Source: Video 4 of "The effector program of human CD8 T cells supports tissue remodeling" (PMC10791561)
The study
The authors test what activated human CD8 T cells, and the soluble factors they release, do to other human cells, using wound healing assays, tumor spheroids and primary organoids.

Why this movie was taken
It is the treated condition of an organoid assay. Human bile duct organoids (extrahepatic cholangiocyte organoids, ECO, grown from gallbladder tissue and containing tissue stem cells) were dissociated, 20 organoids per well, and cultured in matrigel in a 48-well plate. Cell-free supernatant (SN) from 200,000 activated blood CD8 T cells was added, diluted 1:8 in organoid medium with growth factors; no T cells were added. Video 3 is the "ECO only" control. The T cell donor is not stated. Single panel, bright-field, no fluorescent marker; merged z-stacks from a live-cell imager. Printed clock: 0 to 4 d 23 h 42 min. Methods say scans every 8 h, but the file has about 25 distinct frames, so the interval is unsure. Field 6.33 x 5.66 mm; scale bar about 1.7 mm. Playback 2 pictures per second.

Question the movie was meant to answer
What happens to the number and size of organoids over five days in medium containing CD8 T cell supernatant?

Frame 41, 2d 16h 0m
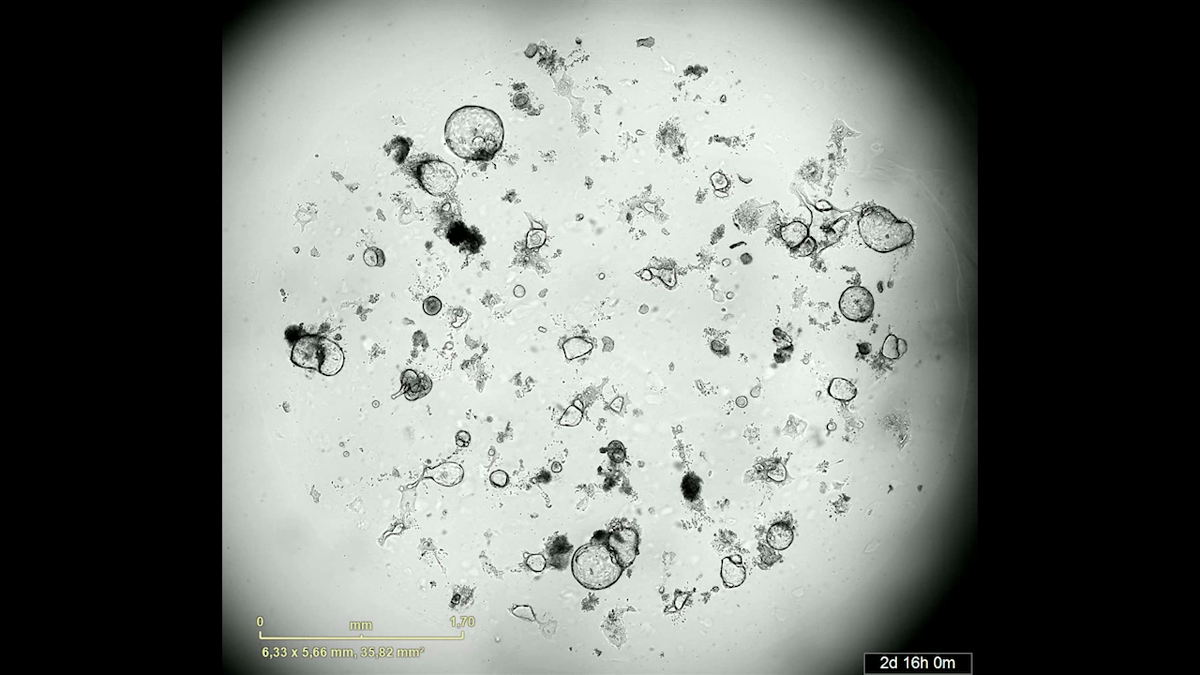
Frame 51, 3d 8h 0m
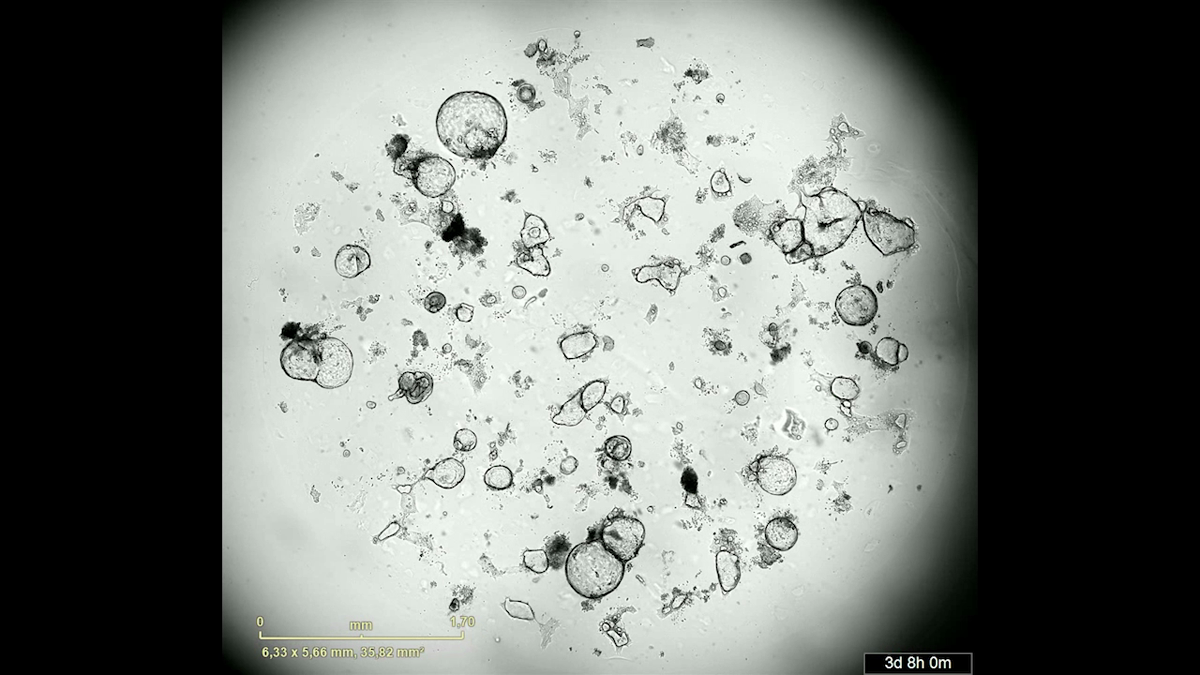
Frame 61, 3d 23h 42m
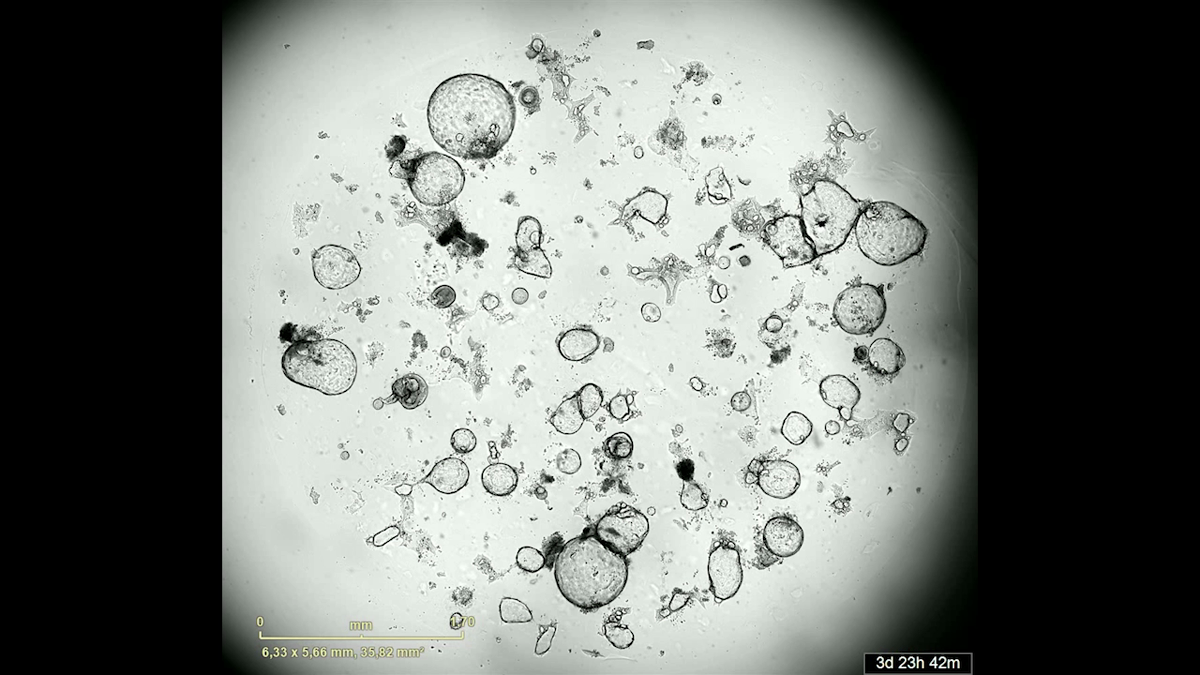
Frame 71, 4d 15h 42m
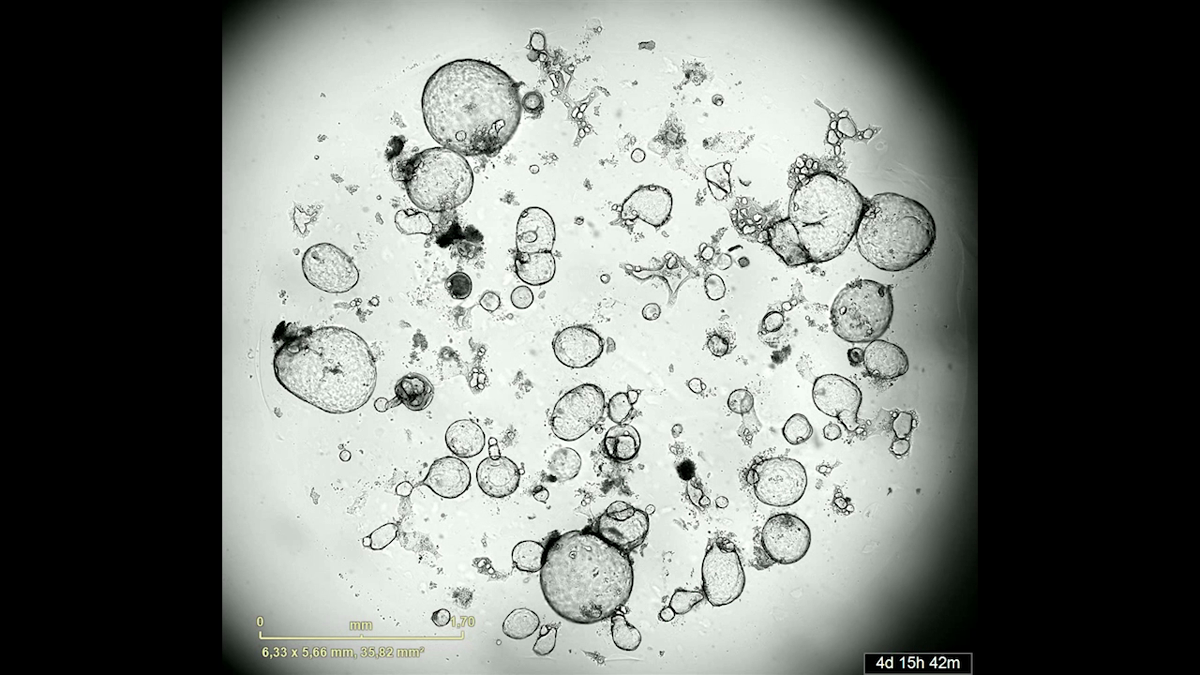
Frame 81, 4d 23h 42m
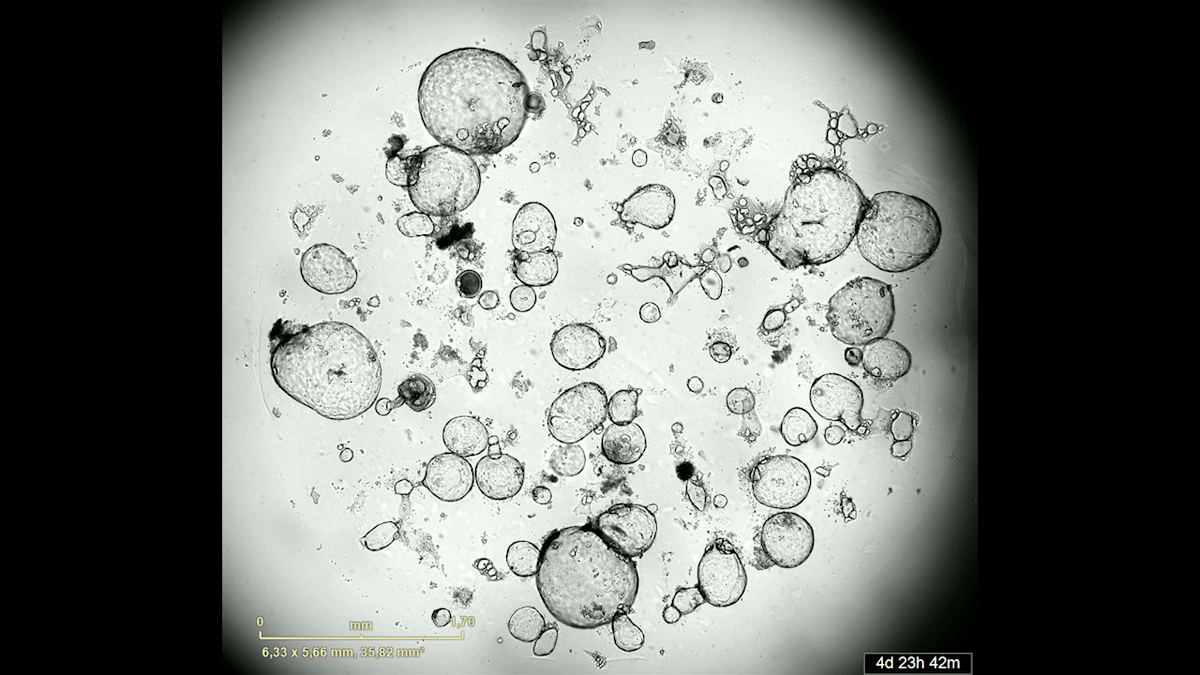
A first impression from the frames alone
Chamber and side pocket exchange size before their septum disappears. Frames: at 3d 8h several small cysts adjoin the chamber. At 3d 15h 42m this pocket is dark and folded while the chamber is broad. At 3d 23h 42m the pocket is wide and angular again and the chamber looks narrower. By 4d 7h 42m and 4d 15h 42m the pocket has shrunk and the chamber is round, and by 4d 23h 42m the septum is gone. Inference: the two lumens may trade fluid through an intermittent, valve-like opening, or the septum may bow one way and then the other as pressure changes. This would make joining a process with leaky intermediate states rather than one sudden rupture. An independent leak in the pocket, or shifting overlap in the merged stack, could look similar.

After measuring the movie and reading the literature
Side pocket collapses and refills before joining
In one pair of bile duct organoid lumens a small side pocket collapsed, refilled while its larger partner briefly shrank, shrank again and then joined it, but other cysts collapse and refill with no partner giving up fluid, so a valve between the two is not shown.

The tests that would decide this, dye crossing from one lumen to the other and single focal planes every few minutes, cannot be run here. What can be measured is one pair, with one informative interval.

The shape changes are real. A large chamber shares a wall with a smaller pocket. The pocket is two cysts at 3d 8h, dark and crumpled at the next scan, one wide lumen at the next, then smaller, and finally its wall is gone. It measures 1193, 652, 1705, 1198, 1172 px2; the chamber 2847, 3466, 3218, 4164, 4865. The movie has 16 scans, the last shown twice.

The proposed exchange is not supported. The two change oppositely in 3 of 4 intervals, but the chamber normally grows, so it falls in only 1 of 4. There, a rough sphere estimate gives -9.5 nL for the chamber against +23.7 nL for the pocket, so at least 60% of the refill needs another source. Most of the pocket's change is at its outer wall. The septum flattens steadily and does not bow back and forth.

Other lumens are the best test. Outside this pair, 4 of 9 measured lumens fell by at least 30% in one interval: the neighbour with its own wall, two lone cysts in Videos 1 and 2 that were picked because they visibly swing, and the upper cyst of an unfused pair here. That last one collapsed and refilled in the same intervals (1415, 955, 1739) while its partner rose throughout, so a refill of 19 nL needed no donor. Video 1 has no T cells, so collapse does not need the treatment.

Some measurements go the other way. Five of nine lumens never fell so far, including the cyst measured in control Video 3. The centre pair shows a mild opposite step just before joining (+10% and -11%). The chamber's slackness when the pocket is full fits exchange too. I put independent leak and refilling followed by fusion at 65%, and exchange at about 20%. Cause is inferred; only outlines are seen.

The source paper shows this well only at 0 h and 120 h, with counts and areas, in Fig. 7B; Fig. S5 adds only counts and areas. The nearest paper, PMC7903752, already describes inflation with sudden collapse and fusion by a widening opening in pancreas and bile duct cancer organoids. What remains is one pair whose lumens swung oppositely before joining.

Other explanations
1. Fluid exchange through an intermittent opening in the septum (about 20%). For: opposite sign in 3 of 4 intervals; slack chamber with full pocket; septum bow fading toward zero as equalising pressure would give; the centre pair, the only other pair with both lumens followed toward fusion, shows a mild opposite step just before it joins (lower +10%, upper -11%, 56-61). Against: sphere proxy gives chamber -9.5 nL and pocket +23.7 nL, so the chamber could supply at most about 40%; no hole is seen; a pair without a donor refills comparably. Untested: flow itself.
2. Septum pushed aside without flow (about 7%). For: 142, 249 and 155 px2 do cross it. Against: only 24-31% of the pocket's change, and the bow never reverses.
3. Projection in merged z-stacks, pocket turning or sliding under the chamber (about 8%). For: pocket is dark and folded at 56; only merged images exist. Against: sharp walls, small debris drift (within about 4 px), chamber outline itself slack.
4. Handling or imaging artefact. The clock offset of 18 min begins at frame 56 and several lumens are small there, so a disturbance is possible; against, the neighbour and control cyst grow smoothly through it.

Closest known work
Nearest: PMC7903752 (opened). Pancreas and cholangiocarcinoma organoids over 7 days: inflation with sudden collapse (size oscillation), modelled as shell rupture with outflow, and frequent fusion in which an opening between lumens widens. Same: both ingredients seen here. Left as new: only the opposite swings of two joined lumens before the septum goes, in one pair; not found in the passages read.
PMC12238380 (opened): lumen fusion in MDCK and pancreatic spheres driven by pressure against cell adhesion; injection or osmotic shock speeds it. No reversible exchange in passages read.
PMC8445475 (opened): theory of two connected lumens exchanging fluid, with direction set by pressure and osmotic difference; embryos, not organoids.
PMC13571819 (opened): review of lumen fusion, paracellular leak and volume oscillation.
Abstracts only: PMC7736890 (human ECO), PMC12807866, PMC8097322.

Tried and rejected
Failed outlines, not used: lower pocket cyst at 51 in a check (182, reseeded to 364); control cyst clipped at 71 and 76 in a check (remeasured); bottom pair lower cyst at 66 in all runs (7754-8209) and at 71; bottom upper cyst at 66 is unstable (1845-2196), so its second dip at 71 (1572) is only 15-28% and not counted; centre pair at 56; left pair at 56 in a check (9108) and spilling at 51 (3330; true value by eye about 2700-2800, then 2046 at 56 and 3223 at 61); Video 2 cluster at 51, 56, 61.
Against my reading: Video 3 lone cyst grew steadily 604 to 1475; Video 4 control cyst 1030 to 3359 without a fall; centre pair 575, 642, 776, 853 and 441, 489, 637, 565, with a mild opposite step before fusion. Sphere volumes are crude: neither pocket nor chamber is a sphere.

